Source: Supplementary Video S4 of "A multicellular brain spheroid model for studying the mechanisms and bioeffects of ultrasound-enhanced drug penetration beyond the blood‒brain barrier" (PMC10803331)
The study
The authors grow spheroids from neurons and astrocytes derived from human induced pluripotent stem cells, plus primary human brain microvascular endothelial cells, pericytes and microglia. They treat them with ultrasound in the presence of gas-filled microbubbles (UTMC) and test how the cells and the barrier respond.

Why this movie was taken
It is the drug-treated member of a pair; Video S3 is the vehicle control. The spheroid was pretreated with 1 µM GsMTx4, an inhibitor of mechanosensitive channels, for 30 min. Cells were loaded with Fluo 4-AM (green, label in frame), a dye that brightens when intracellular calcium rises. Live view of cells on the spheroid surface, single panel; cells lie at different depths, so some are out of focus. Ultrasound: 1 MHz, 250 kPa, 10 µs pulses every 10 ms, for 10 s. By the paper's plot, 120 frames correspond to 30 s, with ultrasound from about 1 to 10 s (up to about frame 40). No clock or scale bar is visible.

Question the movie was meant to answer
With mechanosensitive channels inhibited, does the calcium signal change around ultrasound treatment, and if so when and where?

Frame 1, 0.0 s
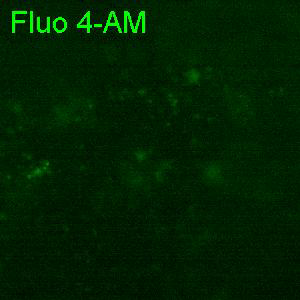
The surface cells of this brain spheroid are at rest, holding cytosolic calcium low before ultrasound is due at about 1 s. Resting cells generally keep cytosolic calcium near 100 nM, roughly ten-thousandfold below the fluid outside, by pumping it out across the plasma membrane and into the endoplasmic reticulum. Any opened channel or membrane tear therefore lets calcium rush in, and release from stores or ATP signalling between neighbours can amplify and spread the rise. Microbubbles oscillating in the ultrasound field push and pull on nearby membranes. GsMTx4, a spider-venom peptide that inserts into the lipid bilayer and blunts the gating of cationic stretch channels such as Piezo1, should block one entry route while leaving pores and store release available. The experiment asks how much calcium signal survives that block.

Fluo-4 is dim across most of the field, with a few soft, rounded glows that are probably cell bodies, some below the focal plane, and one brighter, granular cluster that may be dye trapped in organelles or a cell with higher calcium. Single-wavelength Fluo-4 also varies with loading and depth, so these differences do not rank the cells' calcium levels. The dye does not identify cell type; endothelial cells, pericytes and astrocytes are all candidates.

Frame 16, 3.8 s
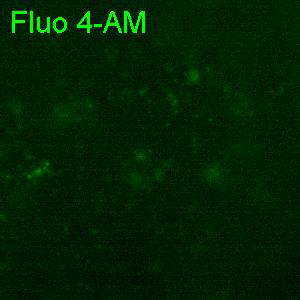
The surface cells are still holding their calcium at baseline, although by the paper's timing ultrasound has been on for nearly 3 s. Fluo-4 in the rounded cell bodies and the granular cluster varies no more than the flicker between neighbouring moments, and no rise starts in one cell or spreads to another. The tissue has not moved either, so nothing here shows that sound or bubbles are yet pushing on these cells.

Stretch channels such as Piezo1 open within milliseconds of membrane tension, and a sizeable membrane tear usually floods a cell with calcium within a second or so. The quiet argues against strong entry by either route so far. The vehicle-control spheroid (Video S3) is equally quiet and still at this stage, so GsMTx4 is not needed to explain it. More likely the cells have not yet been effectively stimulated, because the pulses start later than the plotted time or no microbubble is close enough. Small calcium changes beneath the membrane could also escape this dim, partly out-of-focus signal.

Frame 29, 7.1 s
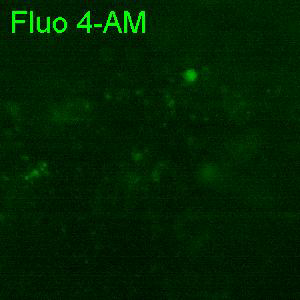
One rounded surface cell suddenly raises its cytosolic calcium just as the whole tissue is jolted. The spheroid, motionless until 6.6 s, shifts within half a second by about a quarter of this cell's width; the cell's Fluo-4 signal nearly doubles within a single 0.25 s step, peaks at 6.8 s and is already slipping by 7.1 s. Other rounded cells and the granular cluster move just as far without brightening, so the shift itself does not explain the flash. A deeper, elongated cell is just starting to brighten.

The vehicle-control spheroid (Video S3) also stays still until about 6 s, then shifts as its calcium begins to rise. The jolt therefore probably marks the first effective push of ultrasound and bubbles, which may mean that the pulses began later here than the paper's plot suggests; the recording itself does not mark them.

A flash this fast in one cell fits a local trigger, probably a microbubble pulling on or perforating its membrane. A pore would bypass GsMTx4, as would release from the endoplasmic reticulum; incomplete channel block is also possible. Most cells stay quiet through the same jolt, so tissue motion alone is not a sufficient stimulus under the drug.

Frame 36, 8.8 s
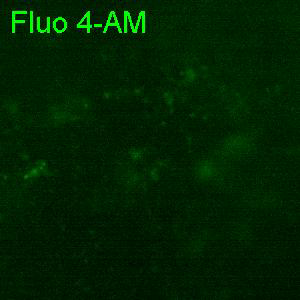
The first responding cell loses its Fluo-4 signal over about two seconds, while a deeper, elongated cell raises its calcium. The loss is much slower than the single-step gain: the extra signal roughly halves each second, passes the cell's own starting brightness at about 8.6 s and keeps falling. Pumps alone would be expected to return the cell to its resting level, not below it, so the drop suggests that a perforated membrane is leaking cytosolic dye; movement of the cell out of focus is the main alternative. Uptake of a membrane-impermeant dye would test it.

The elongated cell, out of focus, brightens from 7.1 s and gains about a third by 7.8 s, then nearly levels off, beside a rounded neighbour that changes little in brightness. Two faint, blurred bodies farther from the first responder also rise by roughly a fifth from about 7.6 s. In-focus puncta and the other cells keep their sharpness and brightness, so a general focus change is unlikely.

Visible cells between the first responder and the others stay quiet, which argues against a wave relayed through them. Separate local triggers within about a second of the jolt seem likelier. Responses under GsMTx4 remain few and scattered.

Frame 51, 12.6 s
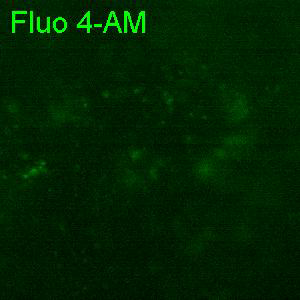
A third prominent cell raises its calcium, well after the first flash. This deep, rounded cell beside the elongated second responder stays at baseline until 11.3 s, then its Fluo-4 signal climbs over the next second and is still rising at 12.6 s. Nearby puncta keep their sharpness, so a focus shift is an unlikely cause. A compact spot also emerges at the end of the elongated cell during this interval and brightens gradually; it could be part of that cell, a process, or a small separate cell.

By the paper's timing the pulses have ended, but if they began with the jolt at 6.6 s, ten seconds of pulses would still be running. A late bubble hit or accumulated strain therefore remains possible. ATP released by stressed or perforated cells, acting on P2Y receptors to discharge endoplasmic reticulum stores, would also fit the delay. In microbubble-treated endothelial cells, release from dead cells peaks at about 4 s (PMC12111609), similar to the lag here. The elongated cell or the first responder could be the source, but relay is a guess.

The first responder fades into the background by about 11.3 s, leaving only faint puncta. This suits dye leakage through a pore. The two faint deeper bodies stay raised, and most other cells stay quiet.

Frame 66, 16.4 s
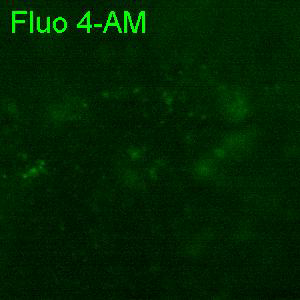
The third responder finishes its calcium rise and settles on a plateau. Its Fluo-4 signal climbs until about 13.6-14 s and then holds across the rounded body to 16.4 s. The elongated second responder and the two fainter deep bodies hold their levels too. The compact spot at the end of the elongated cell keeps brightening, so this neighbourhood is still changing. If the spot is a cell or process, calcium is building there slowly; if it is a bleb or a structure moving into focus, it is not a calcium signal. The granular cluster and the cells farther away stay steady, so no wave is spreading through the visible tissue.

A plateau means that calcium supply keeps pace with the pumps. Continued IP3-driven store release, with or without store-operated entry through Orai channels, could sustain it without stretch channels; a slowly resealing pore is another possibility. If the pulses began with the tissue jolt at 6.6 s, they would be only about to end, so repeated stimulation could contribute as well. Unlike the first responder, these cells keep their dye, which argues against a large, lasting membrane breach. If ATP is acting, its reach seems short, or most neighbours are not sensitive to it.

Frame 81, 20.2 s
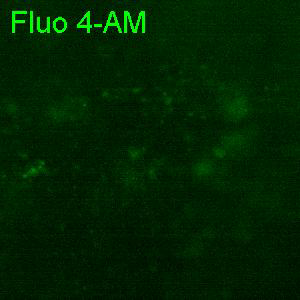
The late-responding cells hold their calcium on a plateau, and no new cell clearly joins them. Fluo-4 in the third responder stays raised about 8 s after its rise, and the elongated second responder stays up at about 13 s, as do the two fainter deep bodies. Small ups and downs are no larger than the flicker between neighbouring moments, so none is clearly recovering or oscillating. The compact spot beside the elongated cell gains only a little more and begins to level off.

Even if the pulses began with the tissue jolt at 6.6 s, ten seconds of them would now be over by more than 3 s, so the signal no longer needs bubble motion. These cells have not yet returned to their resting balance. Store release in non-excitable cells can itself last this long, so the plateau does not prove entry from outside. Retained dye still argues against a large open breach.

The first responder does not recover, and the granular cluster and other cells stay steady. Any ATP released has therefore not recruited a visible second round of responders.

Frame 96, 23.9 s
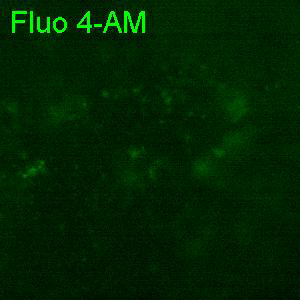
The surface cells stay in the same state: the late responders hold their calcium raised, and no other visible cell clearly joins them. Fluo-4 in the rounded third responder is still up about 12 s after its rise, and in the elongated second responder after more than 16 s; the two faint deep bodies and the compact spot hold too. Their small variations come and go within the flicker, so none shows clear recovery, oscillation or a second rise.

The pulses should have ended between about 7 and 14 s ago, depending on whether they began with the tissue jolt or at the paper's plotted time, so the cells no longer need bubble motion to keep this signal. Prolonged store release, calcium entry or slow clearance could each explain it. A small pore also remains possible, because resealing after microbubble injury can take tens of seconds to a minute (PMC12111609). The first responder still shows no recovery, which keeps dye loss plausible. The quiet neighbours again argue against a spreading wave.

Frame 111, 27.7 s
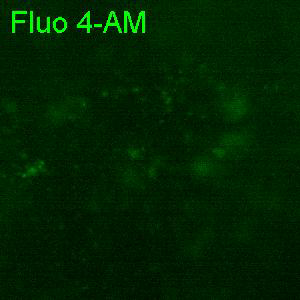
The surface cells show no new calcium response, and the late responders stay raised close to the end of the recording. Fluo-4 persists in the rounded third responder about 16 s after its rise and in the elongated second responder after about 20 s, with only flicker-sized variation; the two faint deep bodies and the compact spot also hold. The first responder still has not recovered, and the granular cluster and other cells stay steady.

At least 11 s after the pulses should have ended, clearance has not brought calcium visibly back down. Continuing store release or entry could balance the pumps. A general focus change is unlikely, because quiet cells and puncta keep their brightness and sharpness, but a local change in depth near the elongated cell, where the tissue deforms most, cannot be excluded.

By this stage the vehicle-control spheroid (Video S3) has brightened over about nine-tenths of its view, some of it out-of-focus glow, with many separate cells raised. Here the rise covers less than a tenth. That fits GsMTx4 limiting stretch-channel entry or its spread, with pores or store release as remaining routes, although one spheroid each cannot rule out differences in dye loading or bubble contact.

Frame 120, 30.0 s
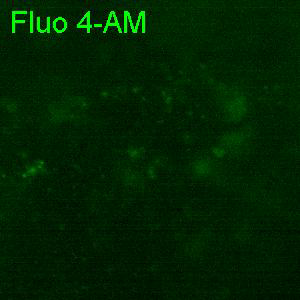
The surface cells end the recording unchanged: the late responders still hold their Fluo-4 signal up, more than 13 s after the pulses should have ended. The rounded third responder, the elongated second responder, the two faint deep bodies and the compact spot vary only within the flicker, the first responder stays dark, and no other visible cell rises clearly.

The movie therefore stops before any of these cells shows recovery, so it cannot separate a long, reversible calcium signal from lasting injury. A later return to baseline with dye retained would favour signalling or a resealed pore, whereas continued rise or dye loss would suggest failing calcium control.

To the movie's question, calcium probably does change under GsMTx4, but only in about five cells, plus one compact spot of uncertain identity: one brief flash at the tissue jolt, three sustained rises within about a second of it, and one about 5 s later. All lie in one part of the view. The vehicle control brightens almost everywhere from its own jolt onward, so the response here is sparse by comparison, not completely blocked.

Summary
Surface cells of the spheroid keep cytosolic calcium low with pumps. Channels, membrane pores or store release can raise it, and Fluo-4 reports the rise. GsMTx4 should blunt stretch-channel entry but leave pores and stores available. Cells stayed at baseline and the tissue stayed still until 6.6 s, although ultrasound was due from about 1 s. The tissue then jolted, and one rounded cell nearly doubled its signal within a single 0.25 s step, peaked at 6.8 s, fell below its own starting level by about 8.6 s and faded into background by about 11 s. Dye leakage through a pore, or loss of the cell from focus, fits that better than clearance alone. An elongated, deeper cell brightened from 7.1 s, and two faint deep bodies from about 7.6 s. A rounded cell beside the elongated one rose from 11.3 s to a plateau at about 14 s, while a compact spot at the end of the elongated cell brightened slowly. All these rises lasted to 30.0 s. Most visible cells stayed quiet, and no wave spread.

The vehicle control (Video S3) is also still and quiet until about 6 s, then shifts as its calcium starts to rise. Ultrasound therefore probably took effect later than the plotted time, so the 11.3 s rise may have come during the pulses.

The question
Calcium probably changed under GsMTx4, in about five cells in one part of the view. Compare 0.0 s with 7.1 s for the flash, 7.1 s with 8.8 s for its loss and the early sustained rises, and 8.8 s with 16.4 s for the later rounded cell and the spot. The frames at 23.9 and 30.0 s show those rises persisting. In the vehicle control, signal rose over about nine-tenths of the view, with cells joining progressively until about 17 s; here it rose over less than a tenth. That fits a drug effect on both entry and spread, but one spheroid each cannot prove it: dye loading, cell depth and bubble contact may differ. Replicate spheroids, normalised single-cell traces and a marked ultrasound onset are needed.

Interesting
1. The first responder flashed, then fell below its own starting brightness, its extra signal halving about every second. This could mean perforation with calcium entry followed by dye loss. A bright cell in the vehicle control also fades to near background after its jolt, so such loss does not need the drug, and Video S2 shows propidium iodide entering a few cells in this model. I am moderately confident of the loss, less of the cause. Propidium iodide in the same cell, a calcium-insensitive cytosolic dye and z-stacks would test it.

2. The rounded cell rose about 5 s after the jolt and stayed high beside an earlier responder. Short-range ATP signalling or a late bubble hit could explain it. The delay is clear; the link is a guess. Apyrase, P2Y blockers, store depletion and calcium-free medium would separate the routes.

3. The compact spot at the end of the elongated cell brightened gradually from about 10 s to about 18 s, and the adjoining rounded body moved nearly twice as far as most other cells by the end. This could be a bleb, a responding process, local tissue deformation or a local focus change. Confidence in the motion is good, in its cause low. Membrane dye, volumetric imaging and tracked bubbles would help.

